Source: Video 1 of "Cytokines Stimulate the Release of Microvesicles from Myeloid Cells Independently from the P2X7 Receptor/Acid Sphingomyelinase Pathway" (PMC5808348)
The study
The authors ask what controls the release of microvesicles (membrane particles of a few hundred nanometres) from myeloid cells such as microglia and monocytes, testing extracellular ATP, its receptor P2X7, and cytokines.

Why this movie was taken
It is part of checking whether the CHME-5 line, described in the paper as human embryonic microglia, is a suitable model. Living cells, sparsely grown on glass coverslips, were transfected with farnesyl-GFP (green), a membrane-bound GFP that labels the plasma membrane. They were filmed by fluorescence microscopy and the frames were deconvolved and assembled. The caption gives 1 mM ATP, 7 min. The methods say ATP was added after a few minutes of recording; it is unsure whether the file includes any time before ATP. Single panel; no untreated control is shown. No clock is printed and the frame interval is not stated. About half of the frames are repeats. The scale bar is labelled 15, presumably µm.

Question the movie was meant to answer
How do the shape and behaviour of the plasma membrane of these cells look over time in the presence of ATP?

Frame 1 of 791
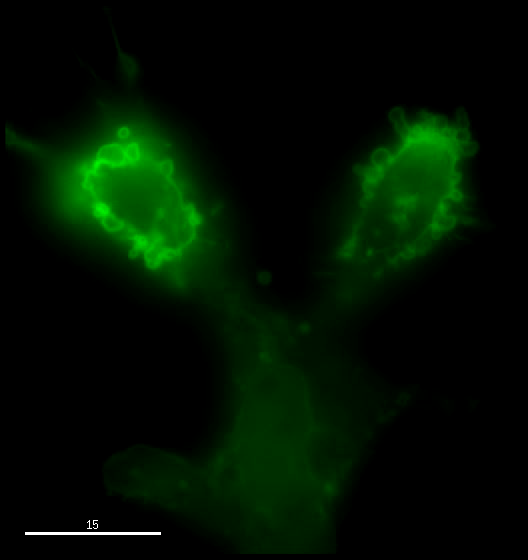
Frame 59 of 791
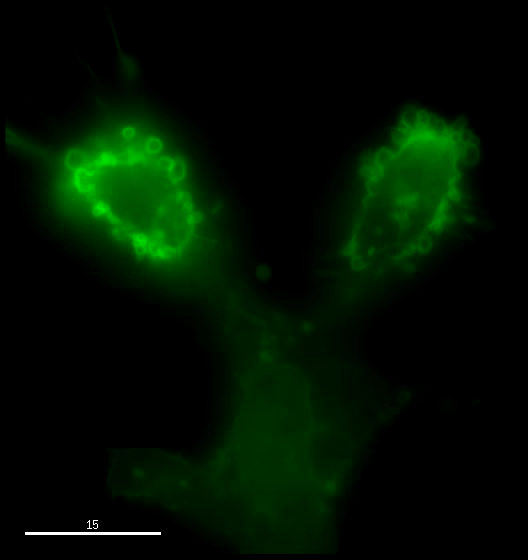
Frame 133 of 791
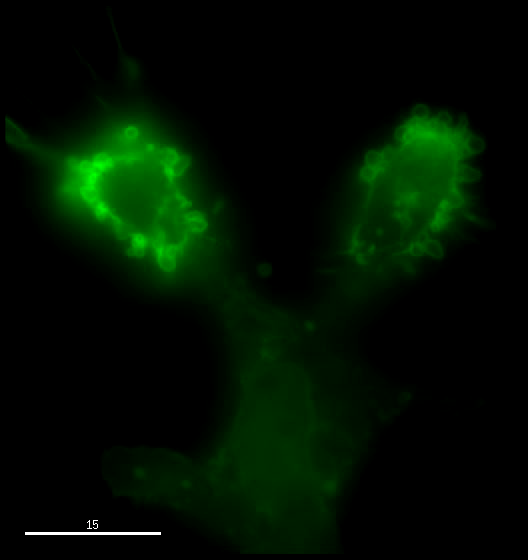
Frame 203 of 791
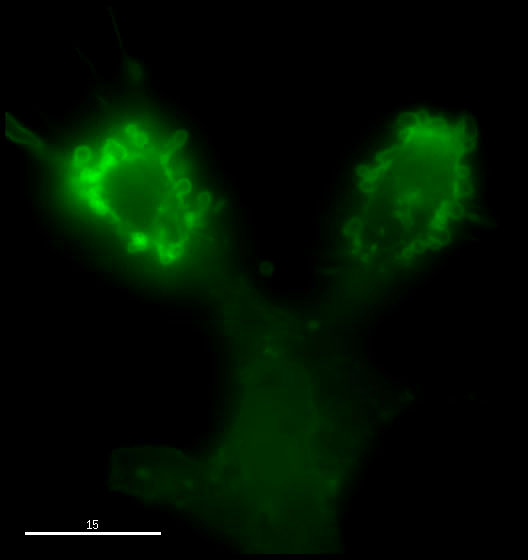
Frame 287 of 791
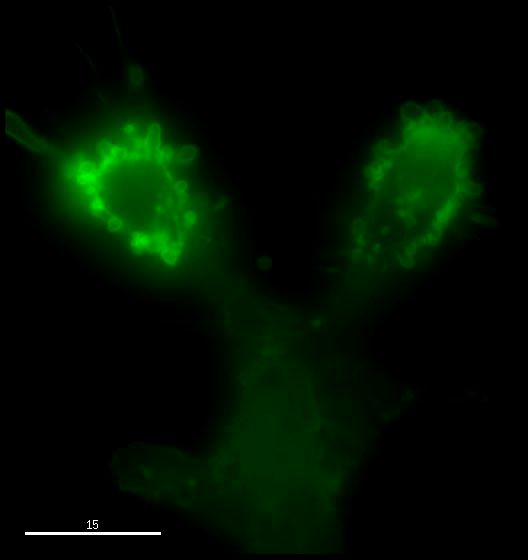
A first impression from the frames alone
A free-looking sphere creeps along a directed path instead of diffusing, as if carried by an unseen tether. Seen: the sphere moves about 4 µm away from the broad cell's margin, almost all in one direction across the sampled frames, and keeps its size. It starts below the line joining the facing lower ends of the two blebbing cells and ends close to that line. Established: by Stokes–Einstein, a free sphere of this size in watery medium would diffuse at roughly 0.4 µm²/s. It would wander tens of µm in 7 min, if that is the true duration, and would jitter between frames. Inference: it is held. A slack membrane thread or thin sheet between the two contracting cells that tightens and lifts a bead at its middle would give this path, as would transport along a retraction fibre. Part of the displacement is probably field drift, since landmarks shift about 1 µm or more, but the sphere moves farther than they do. A large 'vesicle' that looks free could therefore still be cell-attached, which matters for any count of released vesicles.

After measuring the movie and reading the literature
A loose-looking membrane sphere creeps along a path
One membrane ball 1.6 µm wide, in one movie, looks loose but hardly jitters and creeps about 3.6 µm along a nearly straight path, so it is held by something, possibly the cell beside it, although no link can be seen.

What cannot be tested comes first: there is one sphere in one movie, with no untreated control, no z-stack, no cutting of a link and no drug. The cause of its motion is inference.

What is seen is firm. Beside two blebbing cells lies a ball 1.6 µm wide that keeps its size. A free ball would jump visibly between frames. This one jitters by only about 0.05 µm and advances on a nearly straight course. Its mean squared displacement over ten kept frames is 0.021 µm², where free diffusion predicts 4 to 17 µm² depending on the uncertain clock. The tracker recovered synthetic moving discs to 0.005 µm, and sampling once per compression cycle gave the same low jitter, so neither explains it. The net distance alone would prove little: on the shorter clock, 7.6% of free walks go no farther.

Four landmarks show the field drifting mainly right. Correcting for this gives 3.6 µm up and left (3.1 to 4.4 µm by single landmark). Landmarks disagree by about 0.4 µm, and one left fibre moved 1.6 µm.

The first reader proposed a thread between the cells that tightens and lifts a bead in its middle. The ball instead recedes from the right cell's fibres and nears a streak on the left arm. From frame 199 on, the gap averages close to zero, while nearby fibres are clearly visible. Earlier frames have faint signal there, and black clipping could hide a dim thread, so this idea is weakened but not excluded.

The left cell is the likelier holder, at about even odds. The ball stays by its arm, and its path matches the arm's internal texture (129 against 126 degrees). Against this, the arm's outline runs at 78 to 96 degrees, and step-by-step motion of arm and ball is only weakly correlated. Seven of eight arm patches move the same way, but typically 0.9 µm, so arm movement may supply about a quarter of the path. No stalk is visible. The authors' electron micrographs show balls on fibres in ATP-treated cells, which makes attachment plausible but does not show it here.

The passages of the paper that I read do not mention the ball, though it appears unlabelled in Figure 2D. Large astrocyte vesicles moving along neurites are already known: 135 of 209 moved directionally. Particles also ride fibres at about 37 nm/s. This ball, at about 9 to 35 nm/s, is a single further example, much larger than the vesicles the paper purified, and says nothing about their counts.

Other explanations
1. The sphere is part of, or rides on, an arm that itself retracts (about 0.2). For: 7 of 8 left-arm patches move the same way. Against: their median is about 0.9 µm along the path and the largest 1.55 µm (poor match, NCC 0.43), against 3.6 µm for the sphere. This could supply about a quarter. An upper membrane out of focus could move more.
2. Tightening thread between the two blebbing cells, the first reader's favoured form (about 0.1). Against: the sphere leaves mid-gap and recedes from the right fibres. After frame about 199 the gap strip averages 0.00-0.02 grey levels (max 0.84), while right-cell fibres reach contrast 8-12. Not excluded: early frames (1-197) have faint signal there (mean 0.15, max 2.0), 'R fibres2' shifted 1.3 µm, and black clipping could hide a dim thread.
3. Sphere lightly stuck to glass or an unseen sheet and pushed by slow flow (about 0.13). No other loose particle in the field tests this; the right debris, one of the four landmarks, gave a displacement unlike the sphere's.
4. Drift or tracking error (about 0.04). Drift points another way, but landmarks disagree: left top fibre moved 1.6 µm after correction.
5. Compression hiding jitter (about 0.03). Sampling one frame per cycle gives the same low jitter.

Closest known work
Nearest: PMC8275823 (opened). Large astrocyte vesicles on neurons: 135 of 209 moved directionally, 0.011-0.412 µm/s; others moved radially, restrained by a tether. Same: large vesicle, slow directed motion along a process. Different: vesicles placed by optical tweezers on neurons, with actin and PrP tests. Left as new here: only one uncontrolled example beside an ATP-treated CHME-5 cell.
PMC2518865 (opened): virus particles carried on filopodia and retraction fibres, 2.2 µm/min (37 nm/s), by actin retrograde flow; much smaller particle.
PMC9950420 (opened): swellings that can move along retraction fibres and grow to microns as migrasomes; migrating cells.
PMC6247771 (opened): P2X7 activation caused no blebs in primary human microglia; a caution on generalising from this line. The passages read do not describe tethered sphere motion.
PMC4490561 (search result only): beads-on-a-string in apoptotic monocytes.

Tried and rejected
- Claim that 3.6 µm net alone rules out free diffusion: dropped, 7.6% of free walks do this at 103 s.
- Claim that the path is parallel to the arm edge: narrowed. Texture agrees (126 vs 129 degrees), edge contour does not (78-96).
- Claim that no signal at all lies across the gap: narrowed to frames after about 199.
- First co-moving averages were mis-cropped and replaced. Spot tracks of the junction bead and left streak jumped and were replaced by template tracks.
- Contour distance to the arm was confounded by glow and the sphere's rim. Radial profile did not decide shell or filled.
- Cell-line identity search added nothing.

